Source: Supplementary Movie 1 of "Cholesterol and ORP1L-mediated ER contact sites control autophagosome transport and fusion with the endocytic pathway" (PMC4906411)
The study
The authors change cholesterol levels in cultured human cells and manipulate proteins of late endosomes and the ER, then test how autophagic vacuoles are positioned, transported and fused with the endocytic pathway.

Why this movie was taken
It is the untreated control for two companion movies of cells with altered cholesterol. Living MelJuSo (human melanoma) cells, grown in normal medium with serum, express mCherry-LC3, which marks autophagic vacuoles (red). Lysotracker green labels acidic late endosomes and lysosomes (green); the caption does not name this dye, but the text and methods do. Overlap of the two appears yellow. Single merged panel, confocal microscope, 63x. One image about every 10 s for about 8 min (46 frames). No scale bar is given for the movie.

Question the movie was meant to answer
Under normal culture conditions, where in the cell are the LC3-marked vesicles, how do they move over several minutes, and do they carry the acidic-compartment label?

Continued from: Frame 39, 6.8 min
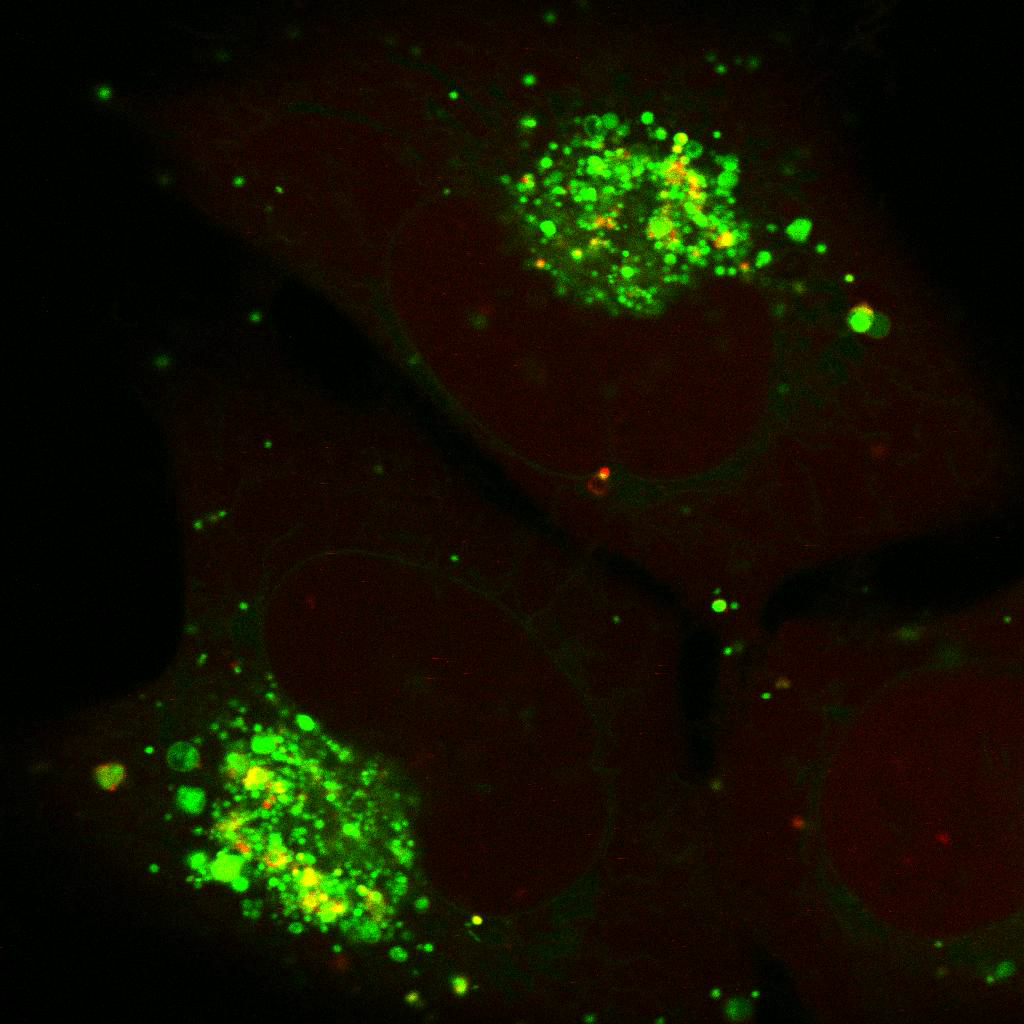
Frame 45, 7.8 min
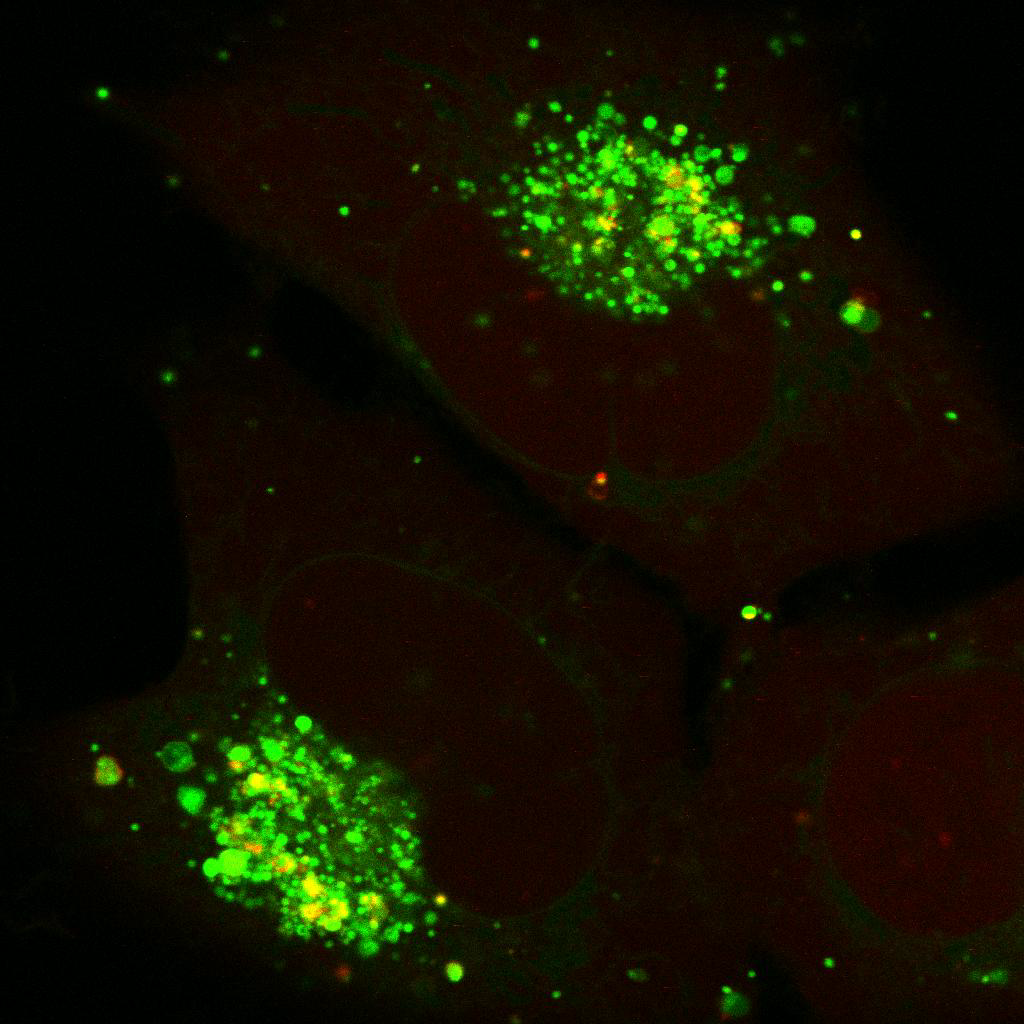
These melanoma cells keep LC3-marked vacuoles in a back-and-forth traffic that still favours perinuclear crowding. Beneath the lower cell's cluster, a small double-labelled vesicle moves inward, drifts back around 7.3 to 7.5 minutes, then runs inward again to the cluster's edge, fitting brief losses of dynein's advantage. The large double-labelled body beyond that cluster almost stops.

In the upper cell, the double-labelled vesicle near the linked unit moves away from it, skirting the cluster rather than approaching it. The unit again carries its dim LC3 extension with little Lysotracker, clearest as a blunt finger at 7.5 minutes and folded near the cap by 7.8. Because such an extension has come and gone at this unit since about 0.9 minutes, it is more likely a flexible membrane tubule or sheet belonging to the unit than a new vacuole entering focus. The acidic partners stay together.

The vesicle between cells jumps within ten seconds, then wavers. The solitary LC3 vesicle stalls and dims without acidifying. The LC3 ring narrows and stays free of Lysotracker, while its spot keeps its acidic patch. Over 7.8 minutes, both crowds have persisted while individual members moved, and the ring has remained apparently unacidified throughout.

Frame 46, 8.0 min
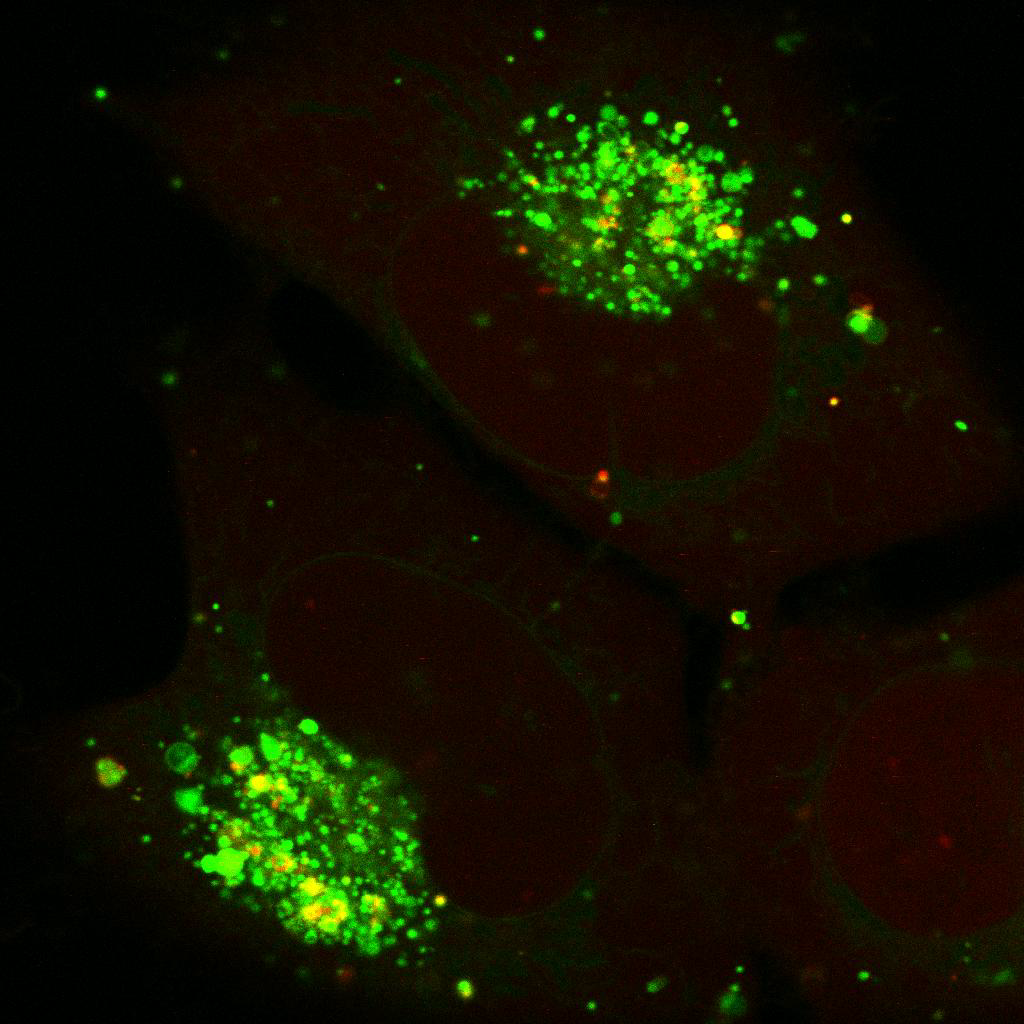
Long-range traffic continues to the end of this control while the perinuclear crowds hold. Over the last ten seconds or so, the vesicle between cells steps back along the edge with its small acidic companion still beside it. Below the lower cell's cluster, one double-labelled vesicle moves away while another stays parked at the cluster's edge, so neighbouring vacuoles are probably under different motor control.

In the upper cell, a small LC3-rich vesicle with Lysotracker appears beside the nucleus. A similar vesicle showed briefly nearby at 6.4 and again around 7 minutes, so it has probably returned to focus rather than run in from afar. The linked unit edges outward intact, and its dim LC3 extension stays attached, now with a brighter LC3 patch where it meets the cap. That favours a structure continuous with or tethered to the unit over a chance passer-by. One double-labelled body in the crowd brightens sharply, but a single image cannot separate fusion from refocusing.

The LC3 ring and the solitary LC3 vesicle barely move and still show no clear acidification, whereas the spot on the ring still carries Lysotracker. Under normal conditions, then, LC3 vesicles mostly gather near the nucleus, often with Lysotracker, and those outside move both ways in fits and starts.

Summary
These melanoma cells keep acidic late endosomes and lysosomes, and most LC3-marked autophagic vacuoles, in a crowd beside the nucleus. From other work, dynein gathers such vesicles, kinesins pull them outward, and fusion with endocytic compartments acidifies autophagosomes. In HEK293T cells, LC3 vesicles also move both ways, and acidic ones move farther and more often outward [PMC8732932]. Motors and microtubules are unlabelled here, so assigning movements to them is inference.

Both fully visible crowds persisted from 0.0 to 8.0 minutes while individual members came and went. In the upper cell, an LC3 patch joined to two acidic compartments moved outward by 1.8 minutes, retreated by 2.7, then shifted unevenly and stayed assembled. A solitary LC3 vesicle ran along the right-hand nucleus, mostly away from its crowd until 5.0 minutes, with pauses and reversals, then partly back by 6.0. A double-labelled vesicle between cells moved in steps and reversed repeatedly, and one beneath the lower cluster reversed around 7.3 to 7.5 minutes. Apparent contacts at 2.7 and 5.7 minutes did not prove lasting. The crowd therefore behaves as a steady population with mobile members, probably reflecting competing motors.

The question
The movie answers this partly. Position is clear: LC3 vesicles lie mostly in the perinuclear clusters, with a minority outside (0.0, 4.6 and 8.0 minutes). Movement is clear only for isolated vesicles, which stall, run and reverse without a common direction (0.0 to 1.8 minutes, 2.7, 3.7, 4.6 to 6.0 and 7.3 to 8.0). Crowding hides individual paths inside clusters, and vesicles can leave focus between images. Many LC3 vesicles carry Lysotracker. The LC3 ring never does, and the solitary vesicle shows only brief patches at its edge, but the spot on the ring carries Lysotracker whenever it is sharply in focus. Overlap in crowds may be apposition, and mean Lysotracker signal in both crowds rises by about 13% with no rise in LC3, so stronger overlap late in the movie need not mean fusion; none is demonstrated. Without a scale bar, speeds cannot be given. In the companion movies, the cholesterol-limited LC3-expressing cell places many double-labelled vesicles at its tips as well as near the nucleus, whereas the U18666A-treated cells keep many LC3 structures with little Lysotracker in or near the crowd. That is one field each, so it shows contrast without measuring an effect.

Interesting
First, the upper cell's linked unit keeps one bright and one dim Lysotracker compartment side by side throughout, and from about 0.9 minutes a dim LC3 streak without Lysotracker comes and goes at its LC3 patch. The compartments may be stably tethered without mixing contents, though depth could cause the difference. The streak may be a membrane tubule; in other cells autolysosomes extend tubules as they reform lysosomes [PMC6697732], but a growing autophagic membrane would look alike. Confidence is high for persistence, low for mechanism. Volumetric imaging with LAMP1, a ratiometric pH probe and photoactivatable lumenal cargo would test it.

Second, the LC3 ring stays beside the nucleus for 8 minutes without Lysotracker, while the LC3-rich spot joined to it carries Lysotracker on one side at 0.0 to 0.9, 3.7 and 5.3 to 8.0 minutes. It could be a long-lived autophagosome tethered to an acidified vacuole, or an overexpression aggregate on a lysosome. Confidence is high for the two states side by side, moderate for their identity. Correlative electron microscopy, syntaxin 17 labelling and a lipidation-deficient LC3 would help.

Third, a faint mCherry focus without Lysotracker in the right-hand nucleus persists and shifts with it; the lower cell's nucleus also shows faint foci. A soluble nuclear pool of tagged LC3 is known from other work [PMC2843706], so these may be nucleolar or nuclear-body pools; vesicles above or below the nucleus are possible. Confidence is low to moderate. Z-stacks, nucleolar markers and endogenous LC3 tagging would distinguish these.

